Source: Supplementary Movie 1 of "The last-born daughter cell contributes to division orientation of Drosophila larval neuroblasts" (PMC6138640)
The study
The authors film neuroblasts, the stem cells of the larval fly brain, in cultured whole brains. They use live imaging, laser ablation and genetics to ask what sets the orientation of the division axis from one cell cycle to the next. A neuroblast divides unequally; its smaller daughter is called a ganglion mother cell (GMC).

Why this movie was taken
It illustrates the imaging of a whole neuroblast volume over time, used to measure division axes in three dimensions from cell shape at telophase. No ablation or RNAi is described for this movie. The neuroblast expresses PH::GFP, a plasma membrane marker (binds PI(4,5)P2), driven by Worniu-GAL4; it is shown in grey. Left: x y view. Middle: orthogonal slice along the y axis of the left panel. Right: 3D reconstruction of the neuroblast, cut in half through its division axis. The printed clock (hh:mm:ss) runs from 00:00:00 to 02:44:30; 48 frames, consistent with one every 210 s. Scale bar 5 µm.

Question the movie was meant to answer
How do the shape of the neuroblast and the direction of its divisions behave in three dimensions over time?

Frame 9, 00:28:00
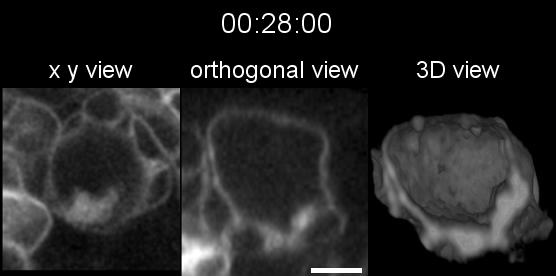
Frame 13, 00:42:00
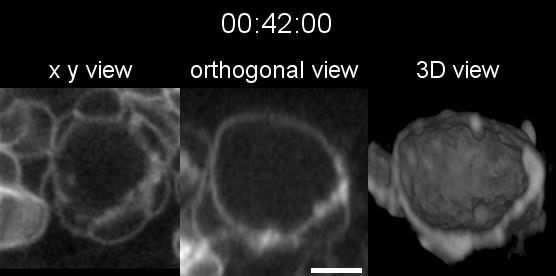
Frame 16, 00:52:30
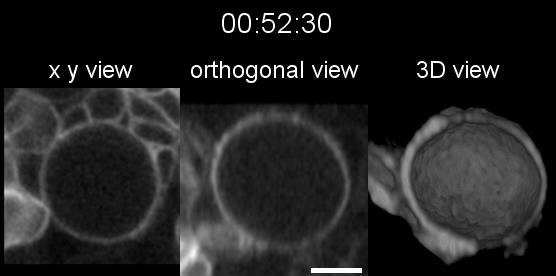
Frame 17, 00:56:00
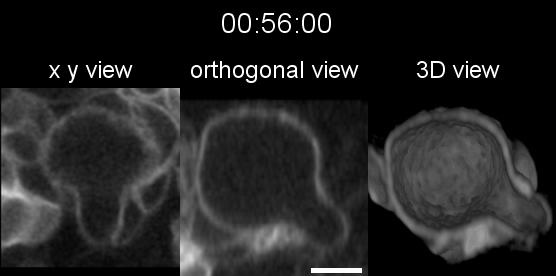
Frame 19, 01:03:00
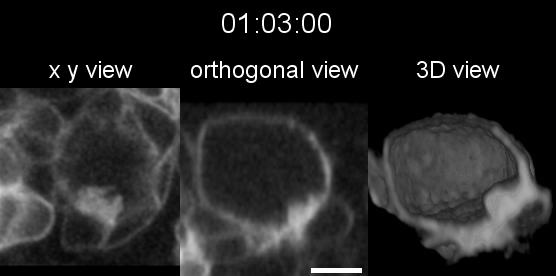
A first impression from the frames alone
The neuroblast returns to nearly the same angular interphase shape after each complete rounding. Seen: about 17-28 min after each budding, the orthogonal outline has a flat outer surface, a sharp corner at the far outer shoulder, a straight or slightly dented far flank and a base tapering toward the progeny (frames 6-7, 22-23, 45-48). The near-sphere between them had erased this shape. Inference: the surroundings (neighbours, probably cortex glia and the outer surface) form a lasting mould that refills when tension falls. The niche geometry is therefore a third possible carrier of axis information besides daughter contact and centrosome, even though the mitotic cell looks round.

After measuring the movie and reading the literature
Stem cell regains similar shape between divisions
In one filmed fly brain stem cell, seen mainly in one slice, the cell becomes almost round at each of two divisions and then settles back into a similar lopsided, flat-topped shape facing the same way; why it does so, and whether the shape guides the next division, was not tested.

What would settle the cause is missing: no movie labels glia together with this cell, softens the surround while the last daughter stays intact, or gives registered 3D outlines from many cells. So the return of shape is seen, and its cause and role are not.

In the vertical slice, this one neuroblast has a flat top, a sharp left shoulder and a straight or dented left side between divisions. It rounds up twice and twice returns to a similar shape. Departure from a circle is 0.12-0.14 in frames 5-6 and 21-23, 0.025-0.03 at the roundest frames and 0.09-0.12 in frames 46-48. Along the arc facing away from the daughters, all three pairs of interphases correlate without turning (0.70, 0.70, 0.87), and the best fit lies within 15 degrees in 68%, 83% and 100% of frame pairs, against 26% for interphase with rounded frames.

Several results weaken this. By simple overlap of the upper cell, interphases (0.072-0.118) are only slightly closer to each other than to rounded stages (0.124). The outline varies widely even within the first interphase. If turning and flipping are allowed, another neuroblast fits about as well, so orientation is kept rather than a unique form. The right shoulder also changes during each interphase, and the xy view changes as daughters accumulate. In Movie 8, one of three pairs of interphases repeats; the other two do not, though the last interphase was sampled very early.

The likeliest reading, about 60%, is that a soft cell fills a space that hardly changes in an hour. Walls lie along labelled neighbours in Movies 2 and 8 by eye. The source text says that neuroblasts bulge towards an ablated neighbour, and glia touch about 80% of the surface. A glial mould is inference, since glia are unlabelled here. A generic shape that follows the polarity axis is the main rival, about 25%.

The claim that this geometry informs the next axis is unsupported. Daughter, centrosome and surroundings stay together, and by the paper's text control ablations deform the cell without altering its next axis, whereas ablating the last-born daughter does.

The paper draws the round-pointed-round change, but I found no comparison across cycles. The nearest paper opened, PMC8174105, reports daughter contacts relaxing to their earlier state after division. What is left as new is a small measurement in one cell.

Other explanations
1. Generic cycle shape whose orientation follows the maintained polarity/GMC axis. Probability 0.25. For: free rotation fits another cell nearly as well (RMS 0.075); the paper's cartoons draw a pointed interphase cell. Against: the arc away from progeny matches as well as or better than the whole outline; walls follow neighbours in Movies 2 and 8 by eye. The deciding test, many registered cells, is missing.

2. Intrinsic cortical memory surviving mitosis. Probability 0.05. No marker, not excluded. Interphase actin pulses are reported as unoriented.

3. Section, drift or fixed display. Probability 0.1. For: one fixed y-z slice, black bands from drift correction, and a changing xy view. Against: the left shoulder is lost and regained with the display unchanged, which constant axial blur cannot do. Likeness of the whole 3D shape could not be tested.

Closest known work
Nearest, opened at passages: PMC8174105. Same: neuroblast membrane filmed through division, progeny contacts relaxing to their pre-polarisation state afterwards. Differs: about contacts and membrane features, not the outline, and not compared over successive cycles.
PMC6138640 (source, opened): same movie, non-round interphase, deformation after neighbour ablation; no cross-cycle shape comparison found.
PMC10635556 (opened at passages): cortex glia form an individual chamber per lineage; neuroblast shape over cycles not found there.
PMC8641948 (opened at passages): interphase cortex becoming round in mitosis; no cross-cycle comparison found.
PMC7521479, PMC7614879, PMC4910015 (search abstracts only): interphase shape or adhesion memory orienting division in other cells.
Left as new: only a measured return of outline orientation in one neuroblast over three interphases in one slice.

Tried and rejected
First segmentation failed on import. Shoulder sharpness from the inscribed circle was noisy. Matching cycle ages gave scattered partners, so the repeated left-then-right shoulder order is by eye only. Axis matching was first fooled by panel edges; corrected, xy vertical maps to the orthogonal horizontal (0.66 vs 0.41-0.49), as in Supplementary Fig. 1a. Top-cap overlap gave weak separation. Free rotation and mirroring removed the difference from another cell. Movie 8's third interphase did not repeat, and was too early and sparse to decide.

